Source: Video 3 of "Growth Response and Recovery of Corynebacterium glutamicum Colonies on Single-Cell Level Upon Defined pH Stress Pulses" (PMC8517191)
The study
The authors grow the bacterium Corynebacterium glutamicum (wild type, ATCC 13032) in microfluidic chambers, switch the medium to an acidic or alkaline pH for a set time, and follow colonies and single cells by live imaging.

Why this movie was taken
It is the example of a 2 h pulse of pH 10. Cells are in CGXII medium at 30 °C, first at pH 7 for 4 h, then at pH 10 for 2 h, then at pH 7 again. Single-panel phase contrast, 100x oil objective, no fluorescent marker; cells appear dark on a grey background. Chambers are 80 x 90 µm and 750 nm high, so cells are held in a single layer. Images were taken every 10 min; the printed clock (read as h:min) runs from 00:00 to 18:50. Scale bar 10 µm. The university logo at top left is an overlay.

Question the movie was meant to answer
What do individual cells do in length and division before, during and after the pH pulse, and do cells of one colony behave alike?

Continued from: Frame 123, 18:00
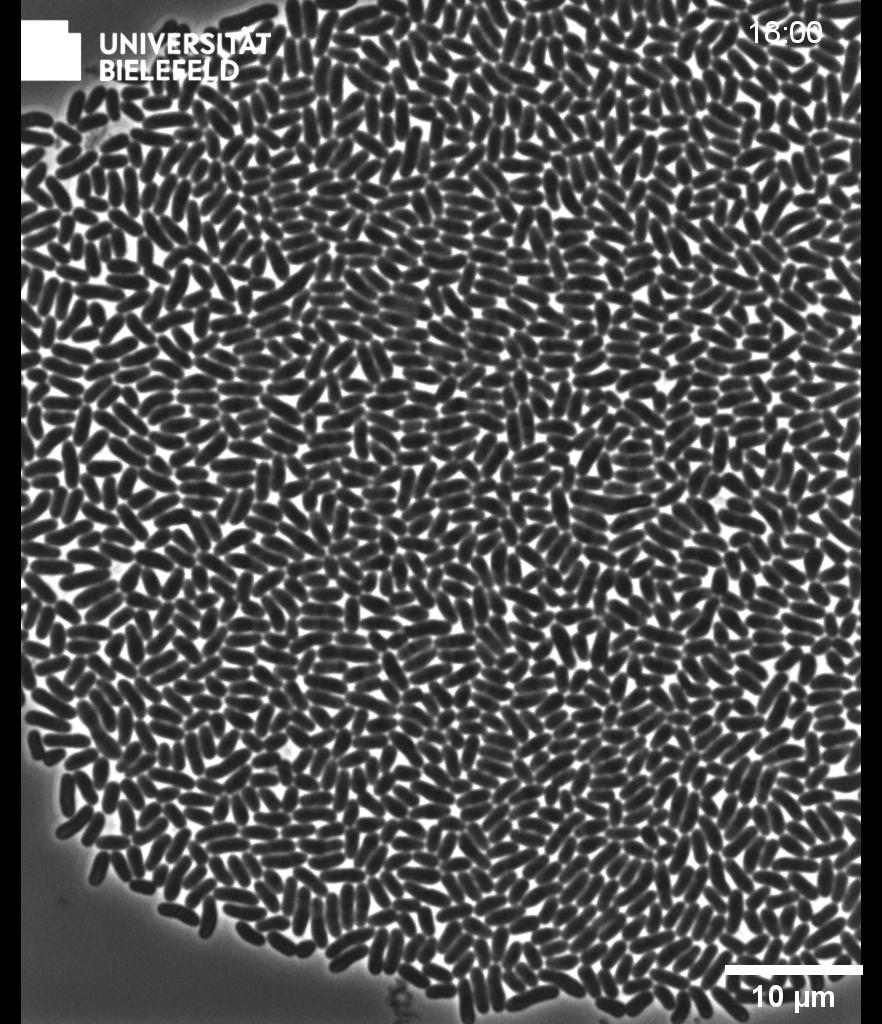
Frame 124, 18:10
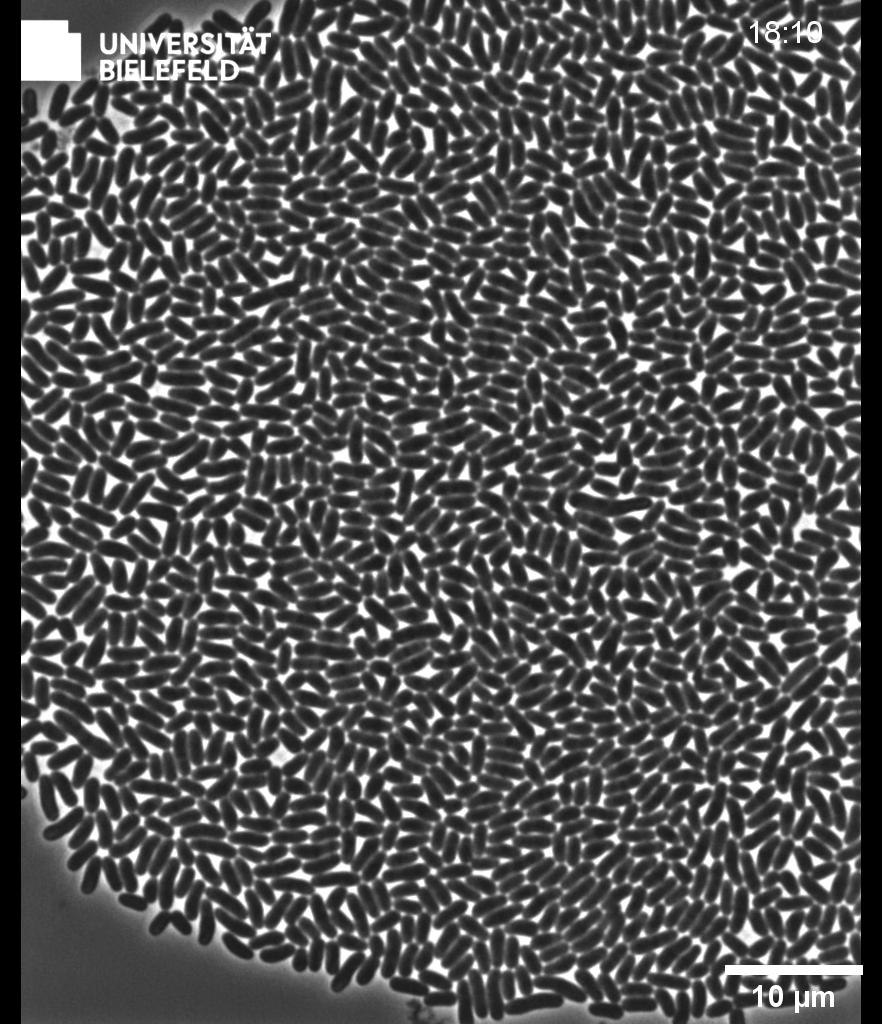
The population keeps expanding from within, and this interval gives a clearer view of one late division. The two-lobed rod near the flank swung by about 20° as its surroundings moved, yet stayed straight and joined, now about 4.8 µm long. Two separate cells end to end would more likely have buckled, so this favours one cell whose halves have not snapped apart, though crowding could hold a pair straight. On the freer lower rim, a rod of about 3 µm had probably snapped into a V by 18:10.

A splayed trio near the flank moved outward about 2 µm and cells deeper in the lower family about 0.6 µm, while the centre and lower end barely moved, again fitting growth throughout.

The unusually long central rod remains near 6 µm. Normal growth since 17:50 should have added roughly 1 µm, so it is probably growing slowly, if it is one cell. The two parallel rods can no longer be followed with confidence.

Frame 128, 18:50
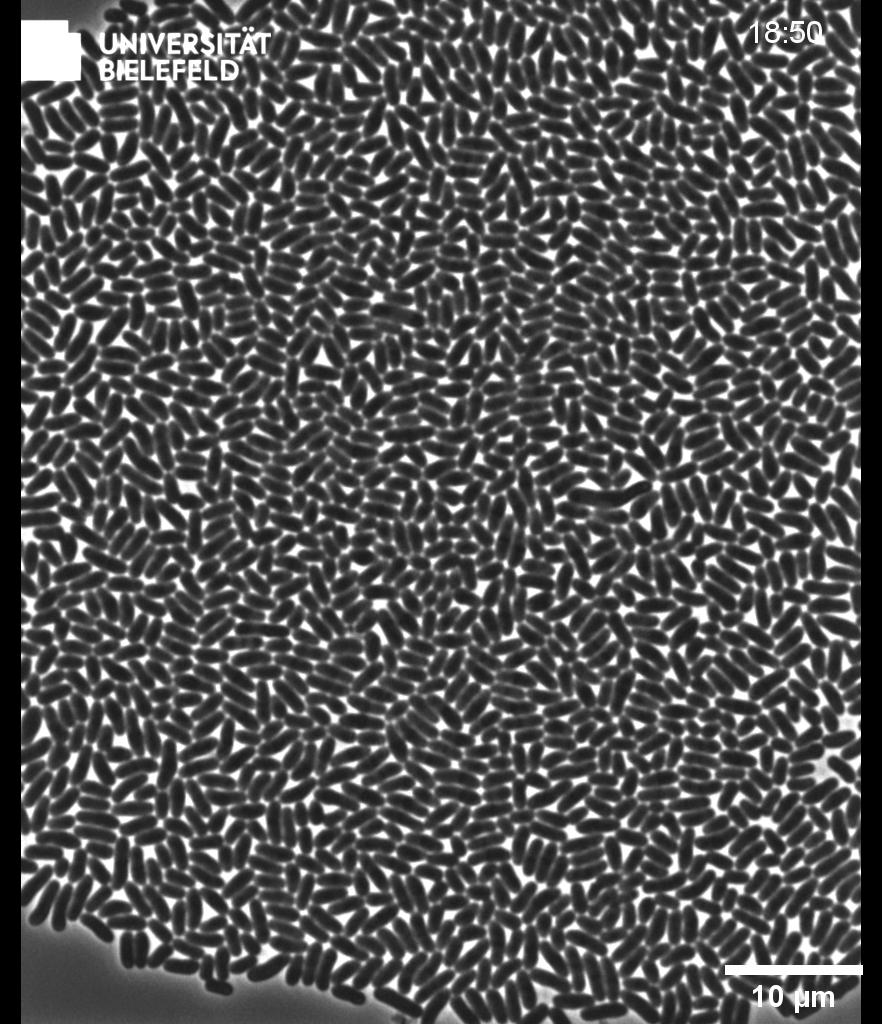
The merged families are still expanding at the end of the movie, while one cell among them has stopped following the normal cycle. The flank rim near the limit of view advanced roughly 4 to 5 µm in 40 minutes, against about 1.5 µm toward the lower end, so growth throughout still exits mainly sideways.

The long central rod stayed near 6 µm and only bent. Gaps that opened beside it at 18:20 and 18:30 show one continuous outline, broad at one end and narrow at the other, without a constriction, so it is most likely a single cell. Normal growth would have taken it to about 7.5 to 8.5 µm or through division, so elongation and septation have probably both stalled. Several generations separate it from the pH 10 pulse, making direct damage unlikely, though nothing here shows the cause.

Interior rods remain shorter than rim rods, as they have been since about 15:40, and shorter rods have now moved into the flank. Crowding or nutrient limitation could do this. A small pocket opened on the far side by 18:50, without evident mass lysis.

Overall, the pulse caused a uniform, reversible arrest; differences between cells appeared during recovery and later with position in the crowd.

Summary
*Corynebacterium glutamicum* grows as rods that, from other work, elongate at their poles, divide near the middle and snap into V-shaped sisters. From 00:00, two founding pairs at pH 7 went through about two rounds of division, with generations of 70 to 100 minutes, reaching 8 and 11 cells by 04:10. By the schedule pH 10 began at 04:00, and within about ten to twenty minutes every cell had stopped elongating and dividing. All stayed intact. A cytoplasm turned alkaline probably stalled wall synthesis: in other work this species holds internal pH only up to about pH 9 outside, while its proton motive force is largely kept (PMC2807442). Phase contrast cannot test this.

The arrest outlasted the pulse. Net elongation resumed around 07:10 to 07:30 and the first cell divided at 07:30, although pH 7 had returned at 06:00. Growth was back at full rate by about 10:00. The families met at 14:30, formed one monolayer by 15:00 and then spread mainly sideways. Interior rods became 10 to 20% shorter than rim rods from about 15:40, and one central rod stalled near 6 µm.

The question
The movie answers this for most cells. Before the pulse, cells lengthened and divided, with newborns near 2 µm and long rods of about 3.3 µm. During it, newborns and long rods alike held their lengths, so the cells of both colonies arrested alike. Afterwards all 19 arrested cells divided, but not together: all eight upper cells between 07:30 and 09:00, ten of the eleven lower cells between 07:40 and 09:40, and the last by 12:10. Longer cells tended to divide first, so most of the spread reflects the stage at which each was held; the last cell, born just before the arrest, also grew unusually slowly. No lasting filamentation followed. The authors' table agrees, with 76 of 77 cells growing after this pulse.

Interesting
First, recovery lagged pH 7's return by over an hour. In the authors' companion movie of a 2 h pulse at pH 5, a rod divided within about ten minutes of the return. Cells leaving pH 10 may need to restore internal pH or repair proteins. Confidence in the lag is high here, but low for the cause, and one movie per condition is compared. Tracking cells with a cytoplasmic pH sensor would test it.

Second, one of 19 cells took over six hours after the pulse to divide while its neighbours had already done so. It could carry more damage or have been a slow grower anyway. Confidence is high for the delay, low for the cause. Following newborns with and without a pulse would separate these.

Third, interior rods shortened with depth, while one central rod stayed near 6 µm from about 17:10. Local nutrient limitation or crowding could reduce size at division; the long rod could have a spontaneous division failure or DNA damage. Confidence is moderate for the size gradient, since outlines blur in dense packing, and low for the causes. Varying medium flow and chamber size, with DNA and SOS-response reporters and unpulsed controls, would help.

